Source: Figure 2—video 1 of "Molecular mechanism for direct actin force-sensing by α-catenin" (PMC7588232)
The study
The authors use purified proteins, with no cells, to ask whether force applied only to actin filaments changes how adhesion proteins bind them. They compare the actin-binding domains (ABDs) of human vinculin and αE-catenin.

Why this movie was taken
It is the TIRF microscopy assay for the wild-type vinculin ABD. Myosin V and myosin VI, motors that walk in opposite directions along actin, are fixed at random on a coated coverslip and hold the filaments. Left panels: actin, 30% rhodamine-labelled and not drug-stabilised. Right panels: Halo-tagged vinculin ABD ("Vinc ABD", 2 µM) labelled with the far-red dye JF-646; the signal reports where the ABD is. Top: without ATP, motors inactive (rigor state). Bottom: with 100 µM ATP, which activates the motors. In this assay the two conditions are recorded one after the other in the same chamber. Images were taken every 2 s; the first 100 s are shown, with a printed clock. Scale bar 20 µm.

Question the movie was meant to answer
How do the actin filaments and the vinculin ABD signal on them compare without and with ATP?

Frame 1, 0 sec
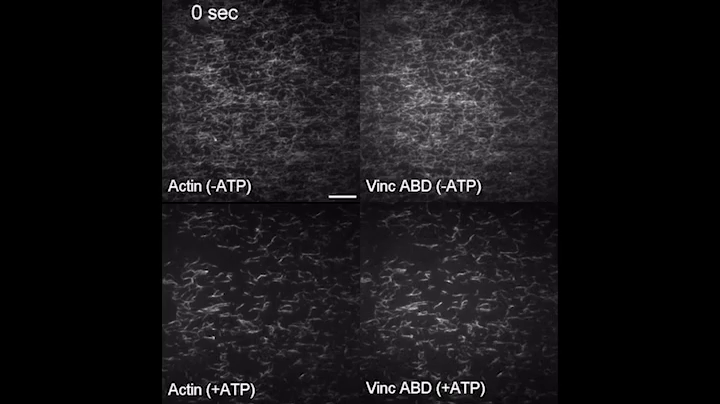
This is a cell-free reconstitution of one step in adhesion mechanosensing: vinculin's actin-binding domain (ABD) meeting filaments that motors can load. Myosin V walks toward the barbed end of actin and myosin VI toward the pointed end. With both fixed to the glass, a filament held by the two is caught in a tug of war, so some stretches should be tensed and others compressed or buckled. The force acts on actin alone, because the ABD is free in solution, and the test is whether loading changes how much ABD binds per unit of actin.

Without ATP, rigor myosins hold a dense, overlapping filament meshwork, and the ABD already decorates it in a closely matching pattern, so binding does not require motor activity. With ATP, the network is already sparse at clock zero: short filaments and thicker, bundle-like pieces lie between bare gaps. Motor activity before this recording began probably broke filaments, and ATP-weakened attachment probably released others. The ABD labels the surviving pieces too. Its total signal is lower, but so is actin's, so only the ABD-to-actin ratio along filaments can reveal a force effect. The thicker pieces could reflect motor gathering or bundling, which the vinculin tail is known to promote.

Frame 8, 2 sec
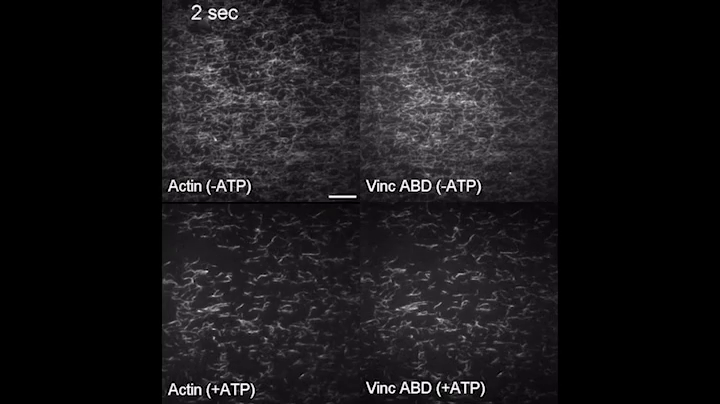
Two seconds is too short for the motors to remodel the network much, and both conditions look nearly the same as before. Without ATP, the meshwork keeps its loops and crossings in place, as expected for rigor myosins, which stay strongly bound to actin when no nucleotide releases them. The vinculin ABD keeps the same pattern along it.

With ATP, most filaments also hold their positions and shapes. That does not show the motors are idle: in other assays myosin V and VI move actin at a few tenths of a micrometre per second, so even free gliding would cover less than about 1 µm here, and opposed motors should move a filament less. One short, bright piece in the lower left of this network does shrink to a compact spot in both actin and ABD signals. The spot stays where one end of the piece was, so that end is probably still anchored while the rest swung up out of the thin TIRF layer or broke away with its bound ABD; one interval cannot distinguish these. In the upper left, a gently S-shaped filament similarly loses much of its middle in both signals and keeps one end.

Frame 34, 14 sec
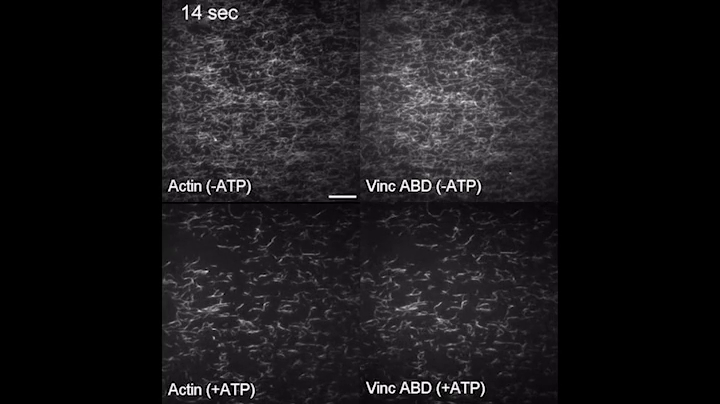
With ATP, parts of single filaments now come and go at the surface, while the network as a whole persists. Toward the upper right, a straight filament shows a long upturned end at 8 to 10 s, which makes it L-shaped, and has lost it by 12 to 14 s, while its straight arm stays put. That is what a poorly held end would do if it swung out of the TIRF layer, although a break would look similar. Beside the thickest bundle, an upright stub appears at 12 to 14 s, and lower down the gap behind a hook-ended filament largely fills in, so other stretches are reaching the motor surface. The thicker, bundle-like pieces largely stay put, perhaps because many attachments hold them.

The vinculin ABD marks the stub and the filled gap as actin does, so it stays with filaments as they move or rapidly rebinds them. That does not yet show stronger binding under load.

Without ATP, the meshwork and its ABD pattern hold still over the same 12 s. The movement therefore depends on ATP, but motors that pull and motors that merely loosen their grip would both produce it.

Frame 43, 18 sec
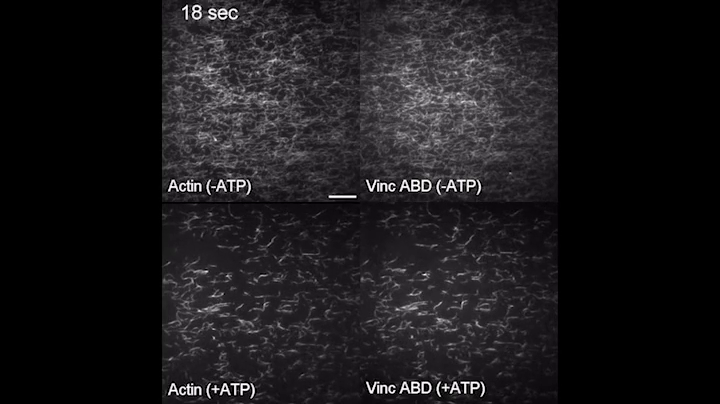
With ATP, stretches that had reached the surface are lost again over these 4 s without the network reorganising. The upright stub beside the thickest bundle fades, and a U-shaped filament at the very top of this network loses one limb while its curved base remains. A poorly anchored stretch moving out of the thin TIRF layer, or a break, fits such losses better than steady gliding. The L-shaped filament toward the upper right begins to show its upturned end again in actin, which argues that this end swung away at 12 to 14 s and did not break off. Most short filaments and bundle-like pieces hold position; a static filament may still be under load.

The vinculin ABD signal fades along the same lost stretches as actin, so actin leaving the layer or breaking explains them better than ABD unbinding alone.

Without ATP, the rigor-held meshwork keeps its layout. Its ABD signal dims slightly but only returns to its level before a brief brightening at 14 s, as expected from fluctuating illumination and not from bleaching or weaker binding.

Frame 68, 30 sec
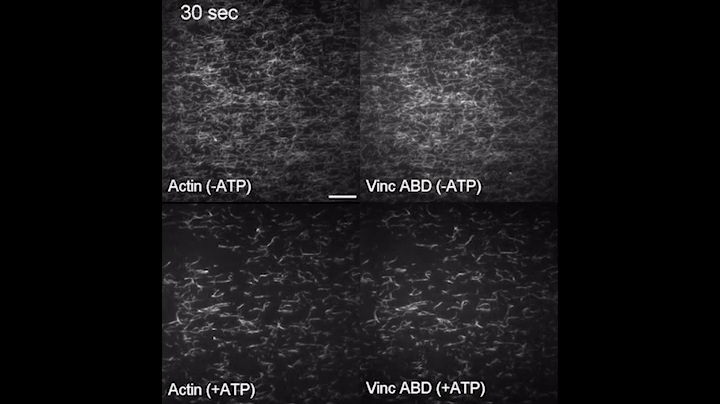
With ATP, individual filaments keep changing at different rates, while most neighbouring filaments barely move. In the upper left of this network, the straight piece left from the S-shaped filament persists for most of these 12 s, then shrinks near the end, leaving a compact bright spot. Breakage, or release by the motors followed by recoil out of the TIRF layer, would fit this late loss better than steady gliding. At the left edge, by contrast, a curved filament becomes brighter and better defined between about 20 and 28 s. Motors may be drawing it closer to the glass or gathering it with neighbours; its bend could reflect compression, but shape alone does not measure load.

The vinculin ABD follows both changes, shrinking with the lost piece and marking the emerging arc. The arc's brighter ABD signal therefore cannot be read as force-enhanced binding, because its actin signal rises too.

Without ATP, the rigor-held meshwork and its ABD pattern stay in place.

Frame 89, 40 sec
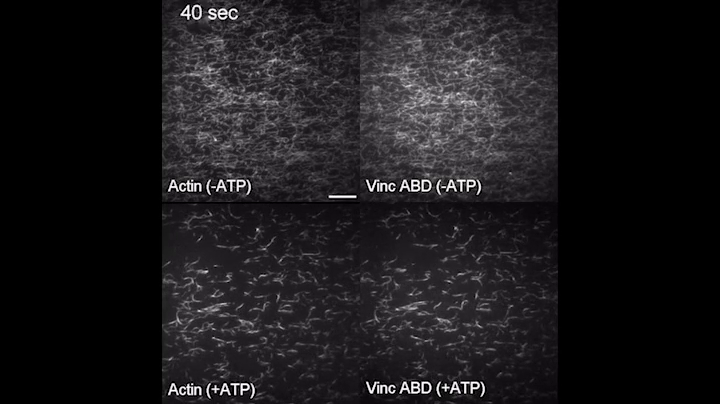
With ATP, the motors hold most filaments while some gain or lose contact with the surface. In the middle of this network, a filament several micrometres long, lying across its neighbours, becomes visible late in these 10 s where only a short stub showed before. Gliding at a few tenths of a micrometre per second is too slow to explain this sudden appearance, so it more likely swung or settled into the TIRF layer, perhaps as motors caught a loose end. At the lower left, a compact actin spot gives way to a short streak early on and the streak persists, as expected if a filament anchored at that spot came to lie along the glass, by settling or by being pulled down. The left-hand arc and most bundle-like pieces persist.

The vinculin ABD marks the new crosswise filament too, consistent with ABD already bound to it or binding within seconds.

Without ATP, the rigor-held meshwork stays put. Its ABD signal is steady and then brightens across the whole field at 40 s with no change in pattern, again as expected from unstable illumination.

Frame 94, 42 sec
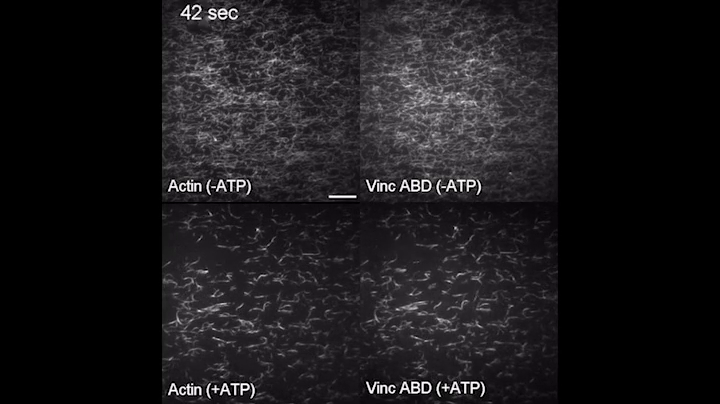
With ATP, contact between poorly held filaments and the motor-coated surface is proving short-lived. The crosswise filament that had just appeared in the middle of this network is already much fainter, leaving a thin trace, so if motors did catch it they did not hold it firmly. In the upper left, the compact spot that was the last remnant of the S-shaped filament disappears from both actin and ABD. This filament has now been lost piece by piece, as expected if motors broke it or let go of its final attachment. The L-shaped filament toward the upper right still shows a short upturned end beside its fixed straight arm. Most short filaments and bundle-like pieces stay in place, probably anchored at several points.

The vinculin ABD shows the same fading and the same loss, so these changes follow the actin and do not reveal a difference in affinity.

Without ATP, the rigor-held meshwork is unchanged. Its ABD signal dims across the whole field while actin does not, which is better explained by fluctuating far-red illumination than by simultaneous ABD release.

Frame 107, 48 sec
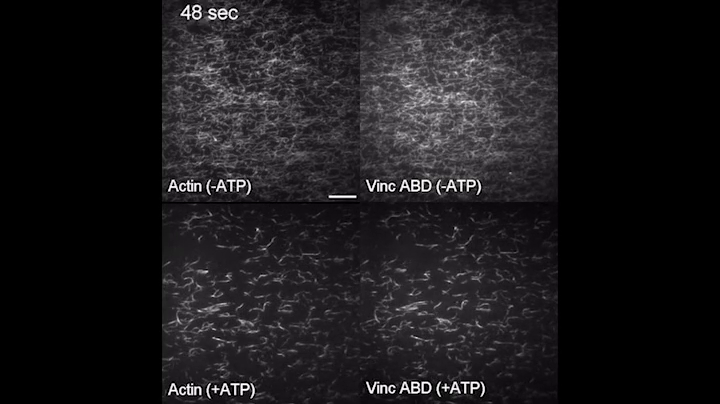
With ATP, the loose parts of filaments keep losing and regaining contact with the motor surface, while the better-anchored parts stay put. The upturned end of the L-shaped filament is somewhat fainter after 6 s, yet its straight arm remains in place, as expected of a poorly held end beside an anchored stretch. The crosswise filament in the middle of this network has not gone: it persists as a shorter, bent piece, so part of it has been caught or has stayed close to the glass. Near the upper left, faint pieces now read as a longer, brighter curved filament, probably because more of its length has settled onto motors, or because neighbouring filaments have come together. Most bundle-like pieces barely move.

The vinculin ABD shows the same bent remnant and the same gain, so its signal still follows how much actin is near the glass.

Without ATP, the rigor-held meshwork stays in place. Its ABD signal recovers across the whole field with no change in pattern, as expected from fluctuating illumination.

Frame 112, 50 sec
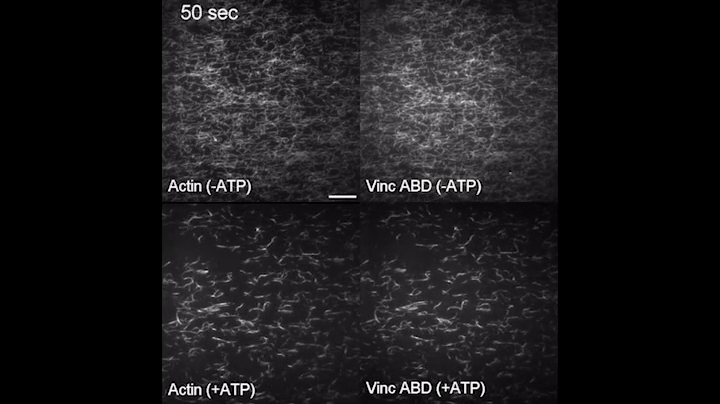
With ATP, a poorly held filament end appears to be swinging in and out of reach of the surface while the rest of its filament stays anchored. The L-shaped filament's upturned end becomes clear again after 2 s in the vinculin ABD signal, with little change yet in actin, while its straight arm has not moved. A free end moving through the thin TIRF layer explains this repeated fading and return better than breakage, though motors may briefly catch it. The clearer ABD signal on this end is not evidence of preferential binding, because the two channels differ in brightness and contrast, and a moving end could differ between them if they were captured one after the other.

The bent remnant of the crosswise filament and most other short filaments and bundle-like pieces hold position, probably because each is gripped at several points.

Without ATP, the rigor-held meshwork is unchanged. Its ABD signal dims slightly across the field without losing its pattern, again consistent with fluctuating illumination.

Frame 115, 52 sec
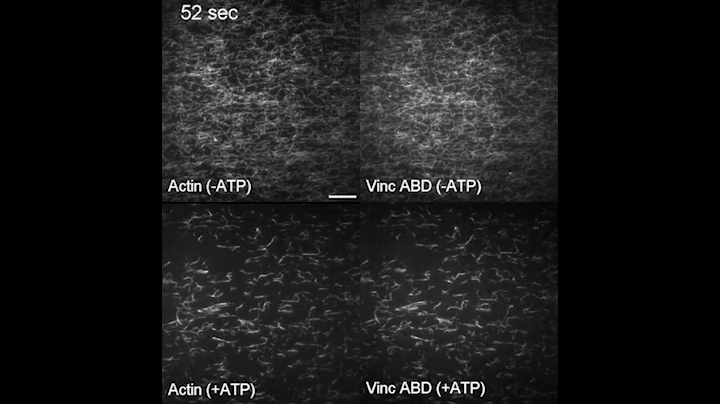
With ATP, several weakly held stretches change within these 2 s while most filaments stay put. The bent remnant of the crosswise filament in the middle of this network fades in actin, and more weakly in the vinculin ABD signal, so its hold on the surface lasted only about 14 s. In the upper left, part of a hooked stretch fades in both signals. The loose end of the L-shaped filament is now visible in actin as well as in the ABD signal, while the straight arm holds its place. Its clearer actin signal supports the view that the ABD-actin mismatch at 50 s was not preferential binding. Whether motors have caught this end or it is only lingering in the TIRF layer is still unclear.

The ABD otherwise keeps marking the same short filaments and bundle-like pieces. Their stillness does not mean that they are free of load, since balanced motors can strain a filament without moving it.

Without ATP, the rigor-held meshwork and its ABD pattern are unchanged, apart from one compact ABD spot that appears in its left part with no matching actin.

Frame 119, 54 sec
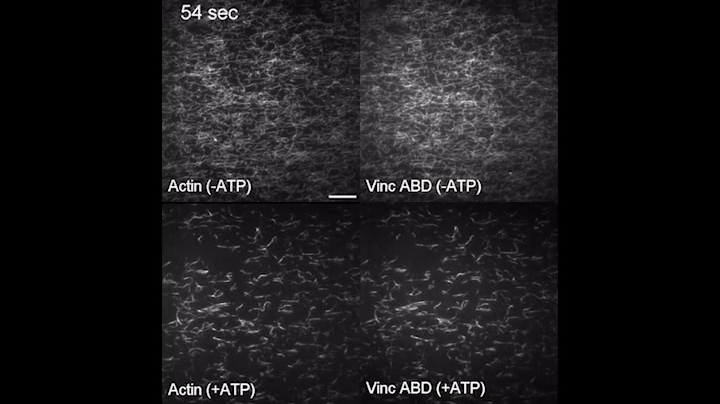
With ATP, most filaments stay in place over these 2 s, so this is no new phase of remodelling; opposed motors in balance or crosslinks between filaments could both hold them. The loose end of the L-shaped filament is fainter in actin but still clear in the vinculin ABD signal, while its straight arm stays anchored. An end still moving through the TIRF layer, imaged at slightly different moments in the two channels, could produce this mismatch. Its fading in actin makes a firm grip by motors less likely, and one end does not show that the ABD prefers it.

Without ATP, the rigor-held meshwork is unchanged and the ABD keeps its pattern. The compact ABD spot that appeared in the left part of the meshwork at 52 s is already gone, with no matching change in actin. It was probably a small ABD aggregate or stray particle passing through the layer near the glass, not ABD released from a filament.

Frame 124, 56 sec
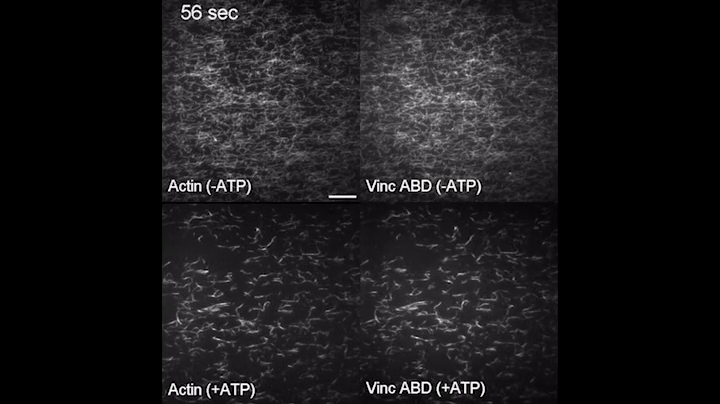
With ATP, loosely held filament ends keep leaving and reaching the motor-coated surface while anchored parts stay put. The L-shaped filament's upturned end fades again in the vinculin ABD signal and stays faint in actin, and its straight arm has not moved. Repeated fading and return fits a free end swinging through the TIRF layer, and argues against firm capture by motors.

In the middle of this network, a short piece just above a bright bundle now reads as a longer curved filament running down to it. A gain of this length within 2 s is too fast for motor gliding, so a loose stretch probably settled near the glass, where motors may or may not hold it. The ABD marks the same added length, so it was already bound or bound within the interval.

Without ATP, the rigor-held meshwork is unchanged. Its ABD signal dims across the field while actin does not, again consistent with fluctuating illumination.

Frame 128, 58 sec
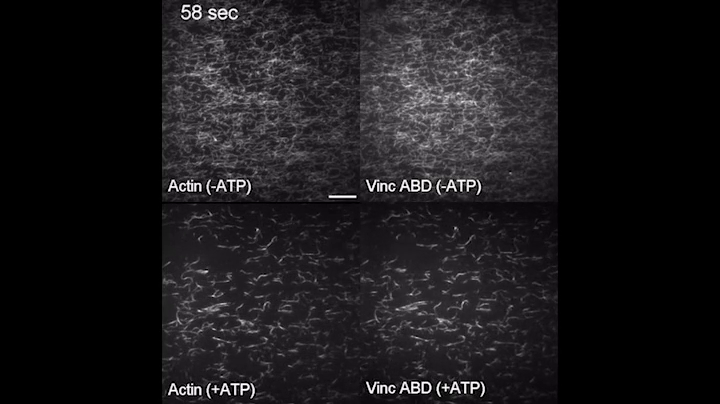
With ATP, the motors fail to keep the stretch of filament that had just reached the surface. In the middle of this network, the longer curved filament seen at 56 s is again mainly a short piece above the bright bundle, with only a faint trace between them. Losing that length within 2 s is too fast for gliding, so it probably swung up in the TIRF layer, though a break is possible. The vinculin ABD fades along the same stretch, less completely than actin, so this is not ABD release alone.

The L-shaped filament's upturned end stays faint and its straight arm stays put, with no clear change over this interval. Lower down, a hook-ended filament reads as longer and more continuous in both channels, probably because more of it lies near the glass. Most bundle-like pieces hold position.

Without ATP, the rigor-held meshwork is unchanged, and its ABD pattern becomes slightly clearer across the field, consistent with fluctuating illumination rather than new binding.

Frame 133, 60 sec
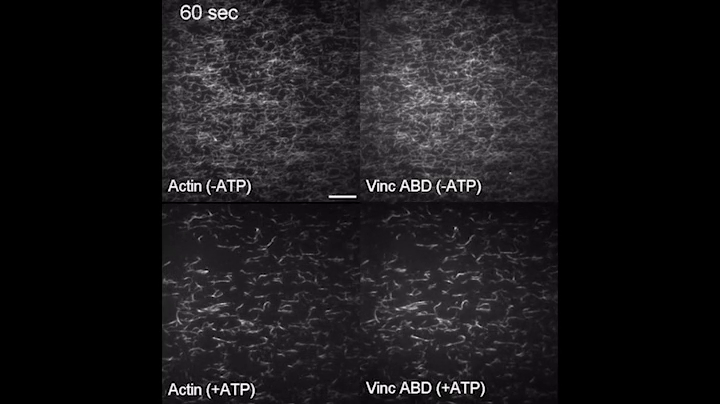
With ATP, most filaments stay anchored over these 2 s, while weakly held stretches still slip in and out of reach of the surface. In the upper left of this network, a curved stretch next to a bright, bundle-like piece becomes much fainter, although the bundle itself stays put. So fast a loss at an anchored neighbour's side fits a loose segment leaving the TIRF layer better than gliding, though a break is possible. The hook-ended filament and the left-hand arc persist, so motors or crosslinks to neighbours probably hold them at several points.

The vinculin ABD still marks the same surviving filaments. In the middle of the network, it traces the stretch between the short upper piece and the bright bundle more clearly than actin does. A stretch moving between two exposures would give this, so it says nothing certain about affinity; it does suggest that the filament seen to lose this stretch at 58 s is still intact.

Without ATP, the rigor-held meshwork does not move. Its ABD signal dims across the whole field while actin holds steady, again consistent with fluctuating illumination.

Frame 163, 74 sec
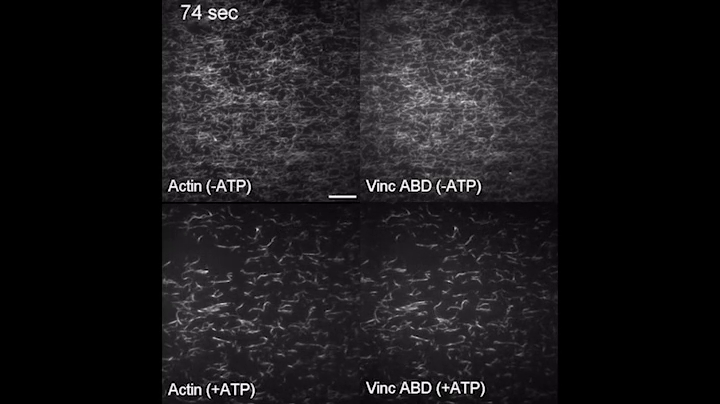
With ATP, most filaments and bundle-like pieces stay near their starting positions over these 14 s, but some added contact with the surface now lasts. Just above the middle of this network, neighbouring short pieces come to read as one longer filament by about 66 s, and it remains to 74 s. A loose stretch probably settled and was held at several points, by motors or by crosslinks to neighbours, although two filaments lying end to end would look the same. To its right and lower, an upright, bent filament gains visible length from about 72 s. By contrast, the curved filament above the bright bundle connects to it strongly at 62 s in both signals and has lost the connection again by 74 s; its return along the same path makes the break I allowed for at 58 s unlikely. The L-shaped filament again shows its upturned end beside a fixed straight arm.

The vinculin ABD marks the same gained stretches, so more ABD here mainly reports more actin near the glass; stronger binding under load would require a higher ABD-to-actin ratio.

Without ATP, the rigor-held meshwork keeps its layout and its ABD pattern.

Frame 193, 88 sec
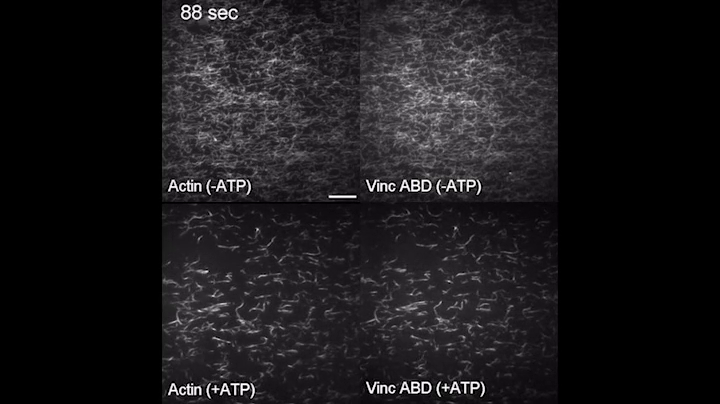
With ATP, two loosely held stretches now spend longer at the surface. In the middle of this network, the curved filament running down to the bright bundle regains length at 78 s, weakens at 80 s, and from 82 to 88 s reads as continuous with the bundle. Motors or crosslinks to the bundle may be holding it, or it may only be dwelling in the TIRF layer. The upturned end of the L-shaped filament strengthens in both signals from 84 s and stays, as expected if motors have at last caught it. Just to the right of the central filament, a smoothly S-shaped filament turns into a tighter, more angular shape between about 82 and 88 s. Opposed motors may have buckled or broken it, though pieces leaving the TIRF layer could look similar. Most other filaments and bundle-like pieces barely move.

The vinculin ABD follows these changes, so it remains on, or quickly rebinds, actin being reshaped. None reveals an affinity change, since actin near the glass changes too.

Without ATP, the rigor-held meshwork keeps its layout and its ABD pattern.

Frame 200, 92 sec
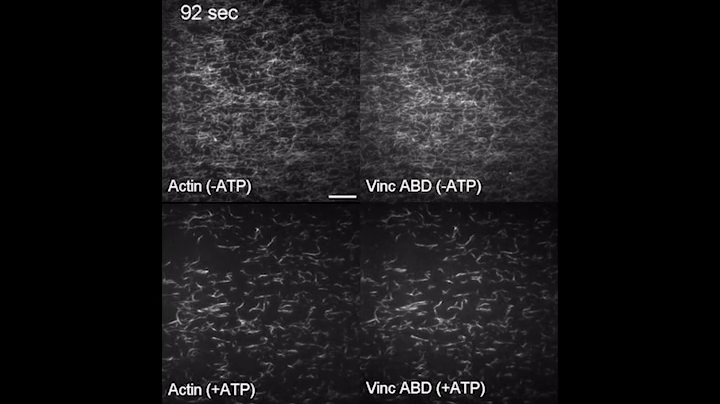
With ATP, part of a filament that had stayed at the surface for about 8 s is moving again. In the middle of this network, the curved filament joined to the bright bundle still spans the gap at 90 s, but by 92 s its middle stretch is much fainter in actin, leaving a short upper piece and the bundle below. The vinculin ABD, however, still marks much of that stretch at 92 s. A slack middle that lifts or dips between two exposures would give this mismatch; a break or ABD release alone would not, because a broken-off piece should leave both channels and released ABD should leave actin behind. It also does not show ABD without actin, since a thin actin trace remains.

The L-shaped filament keeps its upturned end in both signals. The angular filament to the right of the central one keeps its shape, and most other filaments and bundle-like pieces hold position.

Without ATP, the rigor-held meshwork and its ABD pattern are unchanged.

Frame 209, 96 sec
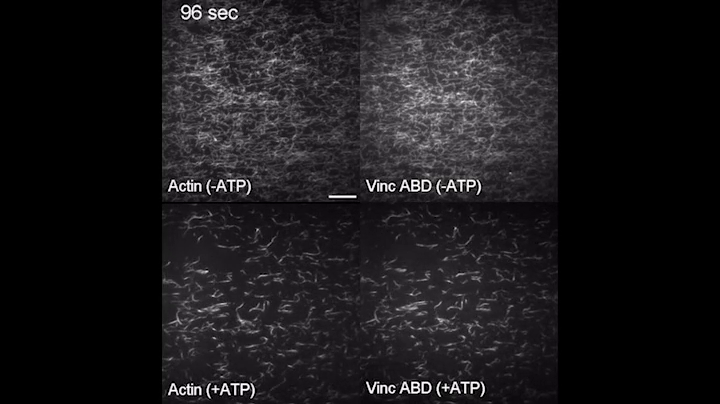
With ATP, one long-held filament is now mostly lost while a slack one returns. At the lower left, the short streak that had lain along the glass since about 34 s disappears by 94 s in both actin and vinculin ABD signals, leaving only a spot at its upper-left end. That end is probably still anchored, and the rest broke off or swung out of the TIRF layer with its ABD, so even a minute of contact did not secure it.

In the middle of this network, the filament above the bright bundle is interrupted in both signals at 94 s, but by 96 s its actin runs down to the bundle again. Regaining this connection along nearly the same path fits a slack middle lifting out of the layer and returning. The ABD still shows mainly the upper piece and the bundle, with only a faint link. This mismatch is the reverse of the one at 92 s, so slightly different capture times explain it better than the ABD avoiding the stretch. The angular filament to the right and most bundle-like pieces persist in both channels.

Without ATP, the rigor-held meshwork keeps its layout, and its ABD signal brightens across the field at 96 s without changing pattern.

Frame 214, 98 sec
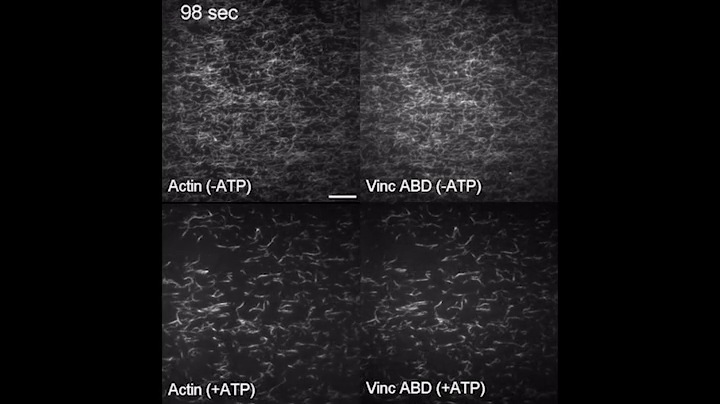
With ATP, slack stretches of filament keep settling near the motor-coated surface while anchored parts hold still. In the middle of this network, actin still runs from the upper piece to the bright bundle after 2 s, and the vinculin ABD now appears to trace this link as well. That makes the mismatch at 96 s more likely a matter of capture timing or contrast, or of ABD binding slightly later, than of ABD avoiding the stretch.

At the upper left, a long curved filament shows a brighter tail at its bent end in actin, and near the left edge a hooked filament becomes clearer in actin; neither gain is matched in the ABD signal, as expected if they arrived between exposures. Gains this fast fit loose ends dropping into the TIRF layer better than gliding, although motors may then grip them. Most bundle-like pieces stay put, which does not rule out load on them, and no ABD gain clearly stands apart from actin.

Without ATP, the rigor-held meshwork and its ABD pattern are unchanged.

